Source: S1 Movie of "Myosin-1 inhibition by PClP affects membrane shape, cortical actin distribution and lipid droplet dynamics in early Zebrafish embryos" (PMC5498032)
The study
The authors treat very early zebrafish embryos with drugs that block different myosin motors and compare cell division, furrows, cortical actin, membrane and lipid droplets. PClP is used to inhibit Myosin-1 (2.5 µM in this study); blebbistatin inhibits Myosin-2 (100 µM where the dose is given).

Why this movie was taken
It compares the two drugs with control embryos in side view, with drug added as the first cleavage furrow was forming, about 30-40 min after fertilization. Live embryos are held in 0.8% low-melting agarose and imaged in transmitted light, with no fluorescent marker. Top panel: PClP; middle ("Bbi"): blebbistatin; bottom: control. The blastodisc lies above the yolk, and its cortical region contains lipid droplets. Printed "1" marks the first furrow and "3" the third furrow, which is parallel to it. Frames are 24 s apart; the printed clock runs from 2.4 to 96.0 min, counted from first furrow formation. The control panel is black with a text note by the end. Scale bars 100 µm.

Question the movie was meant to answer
How do the cleavage furrows and the blastodisc behave over time in each of the three conditions?

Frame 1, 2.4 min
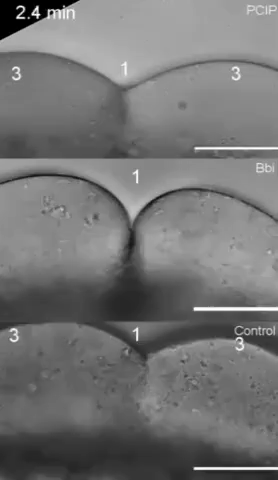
The early zebrafish embryo cleaves only its blastodisc, the cap of cytoplasm on top of the yolk, so its first blastomeres stay open to the yolk below. In work on this embryo, an actin- and myosin-rich band at the cortex starts each furrow; microtubules, added membrane and cell-cell adhesion then deepen it and hold the new walls together. Divisions repeat about every 15 min, and the third furrows run parallel to the first. Myosin-2 slides actin filaments to produce contraction, whereas Myosin-1 is single-headed and links membrane to actin, so inhibiting each separately asks whether furrows need contraction, membrane-cortex coupling, or both.

At 2.4 min all three embryos have indented along furrow 1, so neither drug has erased the furrow already under way. The PClP embryo has a shallow, open notch with a faint boundary below it; the blebbistatin embryo has a deep cleft between steeply rounded blastomeres; the control has a notch continuing into a boundary toward the dark yolk. The surface is still smoothly domed at the marked third-furrow sites, so those divisions have not begun. Droplet-like granules dot the control and blebbistatin cytoplasm, with fewer in focus under PClP. With drug just added, these differences could reflect stage, tilt or focal plane as much as myosin inhibition.

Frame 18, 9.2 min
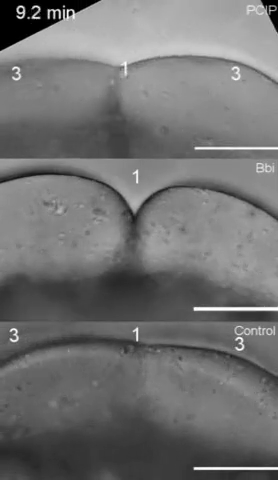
The control embryo brings its two blastomeres together after the first cleavage. Between 2.4 and about 5.6 min its surface notch fills almost completely, then changes little, while a faint boundary still runs down below furrow 1. That boundary suggests closure of the groove over a surviving partition rather than loss of the furrow. Zebrafish blastomeres are known to flatten against one another between divisions, probably as adhesion spreads along the new walls and the rounded cortex relaxes.

The PClP embryo follows more slowly: its notch becomes shallow, but a dip and a dark boundary remain, so this step is not blocked. The blebbistatin blastomeres stay rounded around an open cleft that shallows only slightly. Impaired Myosin-2 could be hindering wall apposition or cortical remodelling, although this cleft also began deeper. Control granules fade partly because the focal plane appears to shift, so their loss cannot be read as transport. No third furrow has started.

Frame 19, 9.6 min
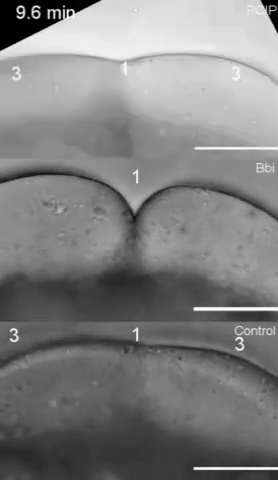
None of the three embryos takes a clear new step in these 24 s, as expected for a short slice of the interval between cleavages. The control blastomeres stay pressed together beneath a nearly smooth surface. The blebbistatin blastomeres keep their rounded shoulders and open cleft, so their failure to flatten together is persisting rather than slowly resolving.

The PClP embryo's dip at furrow 1 looks somewhat shallower and the dark boundary beneath it more diffuse. That fits continued relaxation of the groove, but the whole panel brightens abruptly and its granules change at the same moment, so a refocus or exposure change could account for much of it. The softer boundary therefore isn't evidence that the partition between these blastomeres is breaking down, nor do the changed granules show lipid droplets moving. The surface remains smooth at the third-furrow sites marked in the PClP and control embryos.

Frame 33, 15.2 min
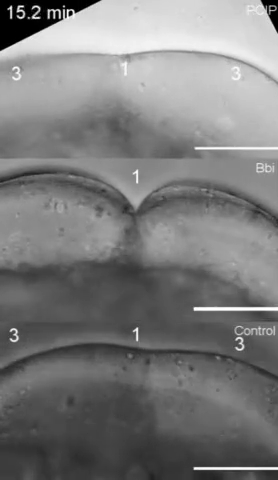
The blebbistatin embryo is probably starting its second cleavage, which divides both blastomeres at right angles to furrow 1. That plane faces the viewer, so its furrow should appear as a second contour below the outer rim rather than a notch. From about 10.4 min such a contour emerges in both blastomeres and becomes clearer by 15.2 min, close to the expected cycle time. Another blebbistatin embryo, seen from above in the same study, does form a furrow crossing furrow 1 at about 12-18 min, so new furrowing despite Myosin-2 inhibition is plausible, although sagging or tilt could give a similar double edge here. The cleft at furrow 1 stays open. The yolk boundary meanwhile climbs under both blastomeres below a level surface, so the left one's cytoplasm thins from about 125 to 110 µm, perhaps because a weakened cortex lets it spread.

The PClP embryo keeps relaxing its groove until only a slight dip remains, while the boundary beneath stays diffuse, leaving the partition's state uncertain. The control surface remains nearly closed, yet its blastomeres meet at a sharper tonal boundary below furrow 1, supporting a surviving partition. Its pale subsurface band broadens, perhaps also from second cleavage, though focus may contribute. Third furrows are still absent.

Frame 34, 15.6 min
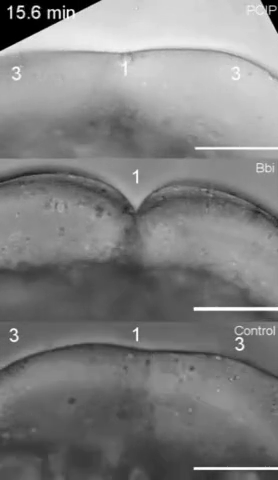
None of the three embryos takes a clear new division step in these 24 s. The control blastomeres stay flattened together under the same nearly smooth outline. Their interior looks different, with yolk texture and dark granules newly sharp and others fading, but this happens all at once beneath an unmoved surface, so a focus change explains it better than lipid droplet transport.

The tonal step below furrow 1 also softens in the control, and the pale subsurface band now looks more alike in the two blastomeres. My earlier use of that step as support for a surviving partition, and of the broadening band as a possible sign of second cleavage, should therefore be weakened, since both vary with focus.

The blebbistatin embryo holds its open cleft and second contour unchanged, which adds no evidence of furrow progress. The PClP embryo keeps its slight dip at furrow 1. No third furrow has begun.

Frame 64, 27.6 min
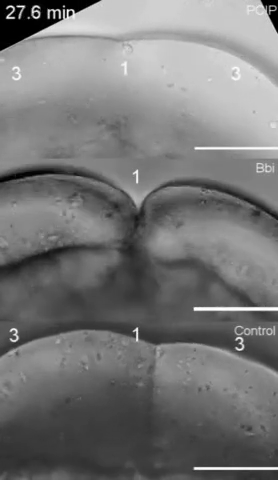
The control blastomeres now clearly remain separate despite their closed surface. The boundary below furrow 1 sharpens from about 17.6 min into a straight line from a small surface step deep into the blastodisc, with granules beside it. This restores the surviving-partition reading I weakened at 15.6 min, consistent with adhering new walls.

The PClP embryo briefly reopens its groove: the dip at furrow 1 deepens from about 4 µm to 10 µm by 20-22 min, then shrinks to about 6 µm. It starts before a refocus at 19.2 min, and the control also dips slightly at 17-18 min, so both may be rounding up for the second cleavage. A small granule cluster sits in the PClP dip, without a comparably sharp partition. Both surfaces rise and become more domed, while yolk texture recedes or blurs. Cytoplasm streaming up from the yolk, known in this embryo, could do this, though tilt and focus may contribute.

The blebbistatin embryo neither rises similarly nor closes its cleft. Its yolk boundary instead keeps climbing under both blastomeres, and the left one's cytoplasm thins to about 87 µm at 24 min before easing slightly. Granules become more evident just above the arched yolk. Its second contour does not advance into a clear furrow in this view, so second cleavage stays tentative. No third furrow has begun.

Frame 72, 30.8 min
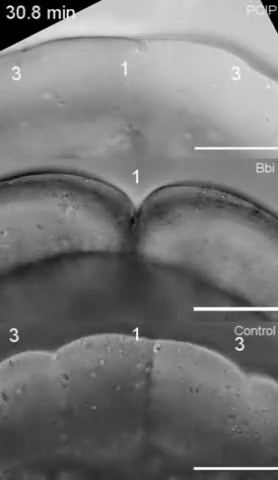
The control embryo has begun its third cleavage. Its outline is still almost smooth at 29.6 min, but by 30.4 min notches indent both flanks near the marked sites, and they deepen slightly by 30.8 min. Such rapid, paired onset about two 15-min cycles after furrow 1 fits a shared cell-cycle clock, with cortical actomyosin probably drawing in the surface. The partition below furrow 1 persists between the blastomeres.

The PClP embryo probably starts at about the same time, but more weakly: its right shoulder becomes broadly concave and its left flank slightly kinked. Timing may therefore be spared while ingression is reduced, although tilt could shallow the profile. The dip at furrow 1 almost disappears.

The blebbistatin embryo shows no new surface furrow, and its first cleft stays open. Its yolk boundary now forms a smoother, continuous arch beneath both blastomeres as the pale patches below fade. Cytoplasm may be separating from yolk there, but focus could contribute.

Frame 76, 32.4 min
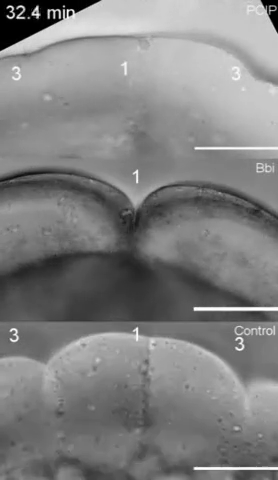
The control embryo drives its third furrows inward quickly. Within 1.6 min the small flank notches become steep clefts on both sides, and the central blastomeres bulge between them as rounded domes. The pale band extending below each notch probably marks the new furrow walls, where cortical contraction would be giving way to membrane addition. Granules, probably lipid droplets, form a column below the left furrow and line the furrow 1 partition. Part of that pattern appears in one step with a focus change, so it shows where they lie better than how they got there.

The PClP embryo is also cleaving: its left kink and right concavity sharpen into shallow notches. This strengthens the reading that timing is roughly preserved while ingression is slower, although tilt may still flatten the profile.

The blebbistatin embryo forms no third furrow in view. Its first cleft stays open, and a small granular cluster appears in the cortex beside it, perhaps gathered droplets or material coming into focus.

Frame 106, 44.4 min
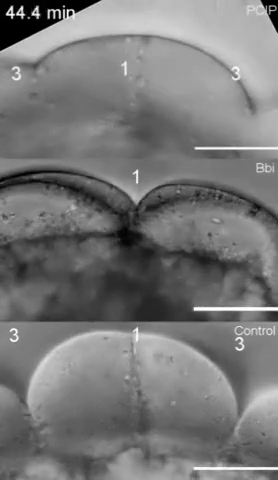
The control embryo deepens its third furrows throughout, fastest before about 36 min, until the central pair of blastomeres stands out as one dome. The pair stays joined along the granule-lined furrow 1 wall, while the newer clefts remain open, unlike furrow 1, which closed within minutes. New wall membrane is probably still being added without adhesion sealing the surface.

The PClP embryo follows along the same path, but later. Its right furrow steepens steadily and its left becomes a definite notch only by about 42 min, so inhibiting Myosin-1 appears to slow ingression without preventing it. Granules gradually form a column below furrow 1, but they mark where the furrow was rather than prove that a wall survives: in another PClP embryo of this study, a similar column remains after the faint line between its blastomeres can no longer be seen.

The blebbistatin embryo still makes no third furrow and never closes its first cleft. Its yolk boundary climbs again, mostly at 36-40 min, thinning the left blastomere's cytoplasm from about 95 to 75 µm, and becomes ragged. Granules crowd the cortex and cytoplasmic base, though sharper focus contributes; earlier work found fewer lipid droplets reaching the cortex under blebbistatin (PMC4650301), so this is not clear evidence of droplet gathering. The cluster beside its cleft does not persist, so it was probably not a lasting accumulation.

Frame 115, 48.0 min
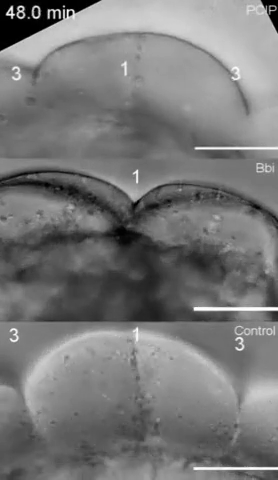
The control embryo is now sealing its third furrows, so the open clefts I noted at 44.4 min were a passing stage. The central dome widens slightly and its neighbour at the right-hand furrow rises against it. The V between them narrows gradually, leaving a thin line of contact running down from a higher meeting point. The left cleft narrows too. New walls are probably adhering and flattening together, as at furrow 1, though longer after onset. The granule-lined partition persists; the softer dome rim suggests some focus drift.

The PClP embryo is still ingressing: its left notch steepens and gains a short wall below it, while its right furrow cuts slightly inward. This supports delayed furrowing rather than arrest.

The blebbistatin embryo forms no third furrow, and its first cleft, though still an open V, begins to shallow, from about 38 to 33 µm deep. Its floor may be rising because the walls are finally meeting or because a furrow with weak contractility is relaxing. Its cytoplasm-yolk boundary gradually breaks up, most clearly under the right blastomere, where a distinct line becomes diffuse and patchy. Disturbed sorting or yolk intrusion could explain this, but so could changing focus.

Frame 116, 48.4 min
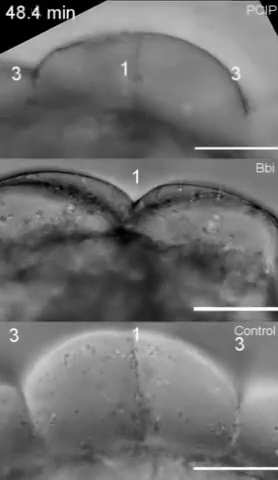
None of the three embryos takes a clear new division step in these 24 s. In the PClP embryo a thin, straight line now runs down from the surface beneath furrow 1, where a column of granules showed before. The whole panel darkens and most of those granules blur at the same moment, so a refocus has changed what is seen. It may have revealed a wall already there, but a column of blurred granules would look much the same, so the line adds little to the case for a surviving partition. The fading column is likewise not evidence of lipid droplets dispersing. The PClP third furrows keep their depth.

The control embryo holds its narrowed third furrows and its granule-lined furrow 1 wall. More granules sharpen beneath the dome and along the flank walls without any change in outline, which again suggests focus rather than transport.

The blebbistatin embryo keeps its open, somewhat shallower first cleft and patchy cytoplasm-yolk boundary, with no third furrow.

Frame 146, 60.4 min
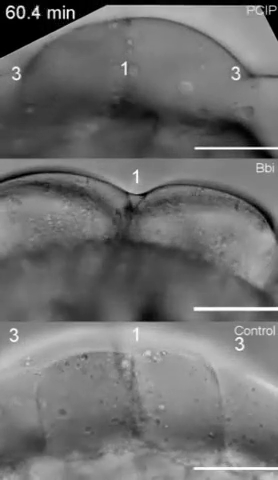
The control embryo finishes sealing its third furrows. Their clefts close into straight walls by about 54 min, and the once-separate dome joins its neighbours under one low, continuous outline. The central pair looks squarer between thin flank walls, as expected if adhesion flattens blastomeres together, though a focus shift contributes from about 56 min. The granule-lined furrow 1 wall persists.

The PClP embryo now starts to lose its right-hand notch: from about 50 min a neighbour's outline emerges and rises there, and the notch shallows from about 27 to 16 µm above a faint wall. This could be delayed apposition, as in the control, or early furrow regression; the left side blurs too much to judge.

The blebbistatin embryo partly loses its long-open cleft. The floor keeps rising until about 52 min, leaving a dip of about 25 µm, half the starting depth, and then holds. As it rises, from about 49 min, the sharp V becomes a rounded floor over a small triangular space and a dark seam. That could be late surface sealing or furrow regression under weak contractility; the seam alone does not prove a partition. Its yolk boundary becomes a smooth arch again, so the earlier break-up was not lasting, and no third furrow appears.

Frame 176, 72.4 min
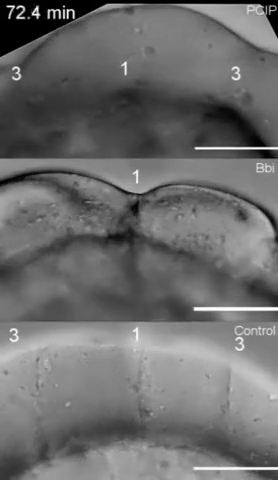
The control embryo consolidates its sealed blastomeres into an even sheet. Its rounded flank walls straighten until they run nearly parallel to the furrow 1 wall, and the surface flattens into one smooth arc over a clean yolk boundary. Adhesion balancing cortical tension would do this. Granules, probably lipid droplets, now line the left third-furrow wall too, though refocusing may reveal some of them.

The PClP dome rises, mostly before 66 min, and its right-hand notch opens steadily into a gentle slope as the neighbour rises even faster beside it, its depth halving from about 16 to 8 µm. No sharp wall appears below, so furrow regression is now as plausible as delayed apposition. Its granule column thins, perhaps through focus.

The blebbistatin cleft gets no shallower. The small space under its floor disappears by about 70 min, leaving a dark seam. This favours late contact over continued regression, without proving a complete partition. Its yolk boundary sinks and blurs until about 65 min, leaving about 100 µm of cytoplasm in the left blastomere, then climbs in a few minutes to leave about 80 µm. The blastodisc has thinned and thickened before, so part of this may be real, but coarse granules sharpen during the climb, which suggests refocusing. No third furrow appears.

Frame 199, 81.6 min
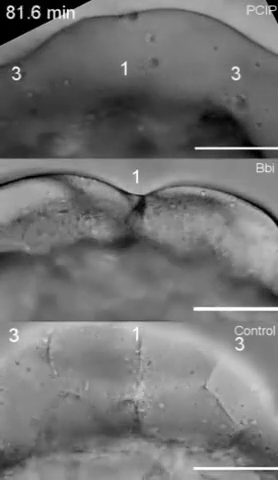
The control embryo has probably begun its sixth cleavage, which in zebrafish divides the blastomeres horizontally into upper and lower tiers. This fits five 15-min cycles after furrow 1. Until about 76 min its third-furrow walls stay nearly straight; they then buckle inward at mid-depth, and by 81.6 min the right wall is sharply angled. The central blastomeres thus narrow at the waist while their outer neighbours fill the space, as an ingressing horizontal furrow would cause. A short cross-wall appears beside the left bend. Granules crowd furrow 1 at the same depth, perhaps lipid droplets gathering there, though focus may contribute.

The PClP embryo shows no such tiering. Its right notch smooths into the slope and no third-furrow wall appears below, strengthening the furrow-regression reading, although a wall out of focus remains possible.

The blebbistatin cleft stays the same depth, but its seam becomes oblique and its yolk boundary flattens and steps irregularly. Contact there still does not establish a complete partition, and neither a third furrow nor tiering is visible.

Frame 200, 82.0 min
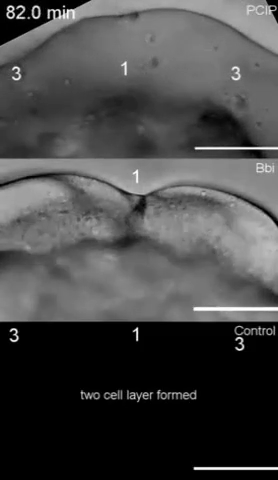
The control embryo has reached a two-layered blastodisc, according to the authors' note, "two cell layer formed", which now replaces its image. This supports my reading at 81.6 min that the bent third-furrow walls and short cross-wall marked a horizontal cleavage, the step that in zebrafish first stacks blastomeres into upper and lower tiers. The recording ends there, so I did not see a horizontal wall completed across the central blastomeres, and the blank panel says nothing about the embryo's later state.

Neither treated embryo visibly changes in these 24 s. The PClP embryo keeps its smooth right-hand slope with no third-furrow wall or tiering below. The blebbistatin embryo keeps its shallow cleft, oblique dark seam and irregular yolk boundary. At the same time after furrow 1, then, both lack the layered organization the control has built, although walls out of focus could be missed. Any later change in them will have no matched control.

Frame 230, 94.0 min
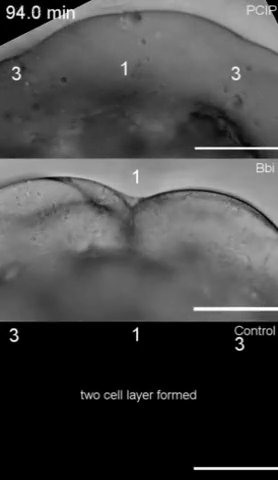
The blebbistatin embryo now gives its best evidence that furrow 1 left a partition. Between about 86 and 88 min the dark seam gives way to a narrower boundary descending from the cleft toward the yolk, with the right blastomere rounded against it. The seam's loss is fairly quick and the yolk blurs, so focus has probably revealed much of this wall rather than the cell building it. A small pale triangle remains over the V, suggesting that the surface is bridged while the blastomeres beneath stay rounded and poorly flattened together. In zebrafish, moving adhesion components toward a maturing furrow depends on Myosin-2 (PMC2686166), so poor apposition is what its inhibition should produce.

An oblique boundary across the left blastomere also sharpens, most clearly by 92 min. It could be a wall from another cleavage or a deeper cell's rim, so internal division cannot be excluded from the surface alone. No third furrow appears.

The PClP embryo loses most of its dip at furrow 1, and its dome becomes more symmetric. No third-furrow walls or tiers emerge, which still favours furrow regression, though walls out of focus remain possible.

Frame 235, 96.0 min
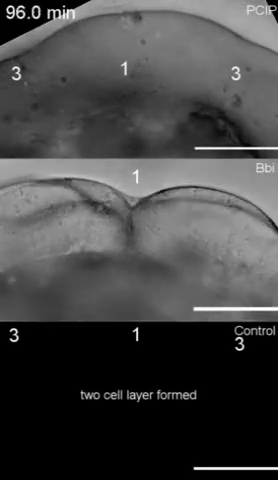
The blebbistatin embryo shows a second contour in its right blastomere, like the one already crossing the left. Its single thick rim begins to separate by 95.2 min, then splits by 95.6 min into a thin, slightly higher outer surface and an inner boundary, with a granule-bearing crescent of cytoplasm between them. The pair could be blastomeres lying at different depths on either side of a second-cleavage wall, which would support my 15.2 min suggestion. In the same study's top view, however, a blebbistatin embryo's second furrow forms and then becomes fainter, so such a wall may be incomplete. A bulging cortex or tilt could also do this, and granules and yolk edge change with it, so focus probably contributes; a newly built wall isn't shown. The furrow 1 boundary and bridged cleft persist without a third furrow in view.

The PClP embryo doesn't visibly change. Its smooth dome still lacks third-furrow walls or tiers, so regression after delayed ingression remains the favoured reading. Neither treated embryo shows the control's layering as the recording ends.

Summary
The early zebrafish embryo divides only its blastodisc, on a cycle of about 15 min. In other work, actomyosin starts each furrow, then added membrane and adhesion complete the walls, the adhesion step needing Myosin-2 (PMC2686166). All three embryos had indented at furrow 1 by 2.4 min, around the time of drug addition.

The control blastomeres flattened together by about 5.6 min, keeping a partition below. Third furrows appeared at about 30.4 min, deepened fastest before 36 min and sealed by about 54 min. Walls straightened by 72.4 min, then buckled by 81.6 min, probably through horizontal cleavage. The authors' text reports two layers at 82.0 min.

The PClP embryo closed furrow 1 by about 12 min, reopened it slightly at 18-24 min, and began third furrows at about the same time as the control. These were still deepening at 48 min (right notch about 27 µm), then shallowed steadily into slopes by about 82 min.

The blebbistatin blastomeres stayed rounded around a cleft that began 53 µm deep, still measured 38 µm at 44.4 min, then shallowed to 25 µm by about 52 min as its floor rounded over. A boundary below became clearer by 88 min. Its left blastomere's cytoplasm thinned from about 125 to 87 µm by 24 min, then varied. No third furrow appeared.

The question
The movie answers partly. The control completes and seals its furrows, then builds layers (44.4 and 72.4 min; layering rests largely on the text note). Under PClP, third furrows start on time but ingress slowly and probably regress (44.4 versus 72.4 and 96.0 min). Under blebbistatin, furrow 1 persists but its blastomeres appose poorly, and no third furrow is visible (15.6, 44.4 and 96.0 min). A second furrow is possible: another blebbistatin embryo, seen from above, forms one that later fades.

Myosin-1 inhibition thus seems to impair deepening and stability, and Myosin-2 inhibition later furrowing and apposition. The slower closure of furrow 1 under PClP is not reliable, because in the study's close-up movie control and PClP grooves both take about 20 min to flatten, whereas the blebbistatin cleft again stays open. One embryo per condition here, focus drift, tilt and unequal starting furrows limit this, and drug specificity is untested.

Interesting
1. This control closed furrow 1 within minutes but held its third furrows open for about 20 min. I am confident of the timing in this embryo, but another control in the study kept its furrow 1 groove open for more than 15 min, so embryos or viewing angles may differ more than cleavages do. Timing closure of each furrow in many controls, with cadherin and active myosin imaged, would test it.

2. Granules lined the control's furrow 1 wall and later its left third-furrow wall. If they are lipid droplets, their delivery probably needs actomyosin: earlier work found recruitment to the blastodisc depends on it and not on microtubules (PMC4650301). Their position is fairly certain, their identity and movement are not, because focus changed. Confocal tracking of a droplet dye, with each myosin inhibited, would show whether actomyosin delivers or traps them at walls.

3. The blebbistatin embryo bridged its cleft surface while its blastomeres stayed rounded. A thin surface layer or membrane might span the gap without flattening the cells together. I am confident that the floor rose at 46-52 min, less so of bridging, since tilt could mimic it. Three-dimensional membrane imaging, tracer dye exchange between blastomeres and washout would test continuity and reversibility.

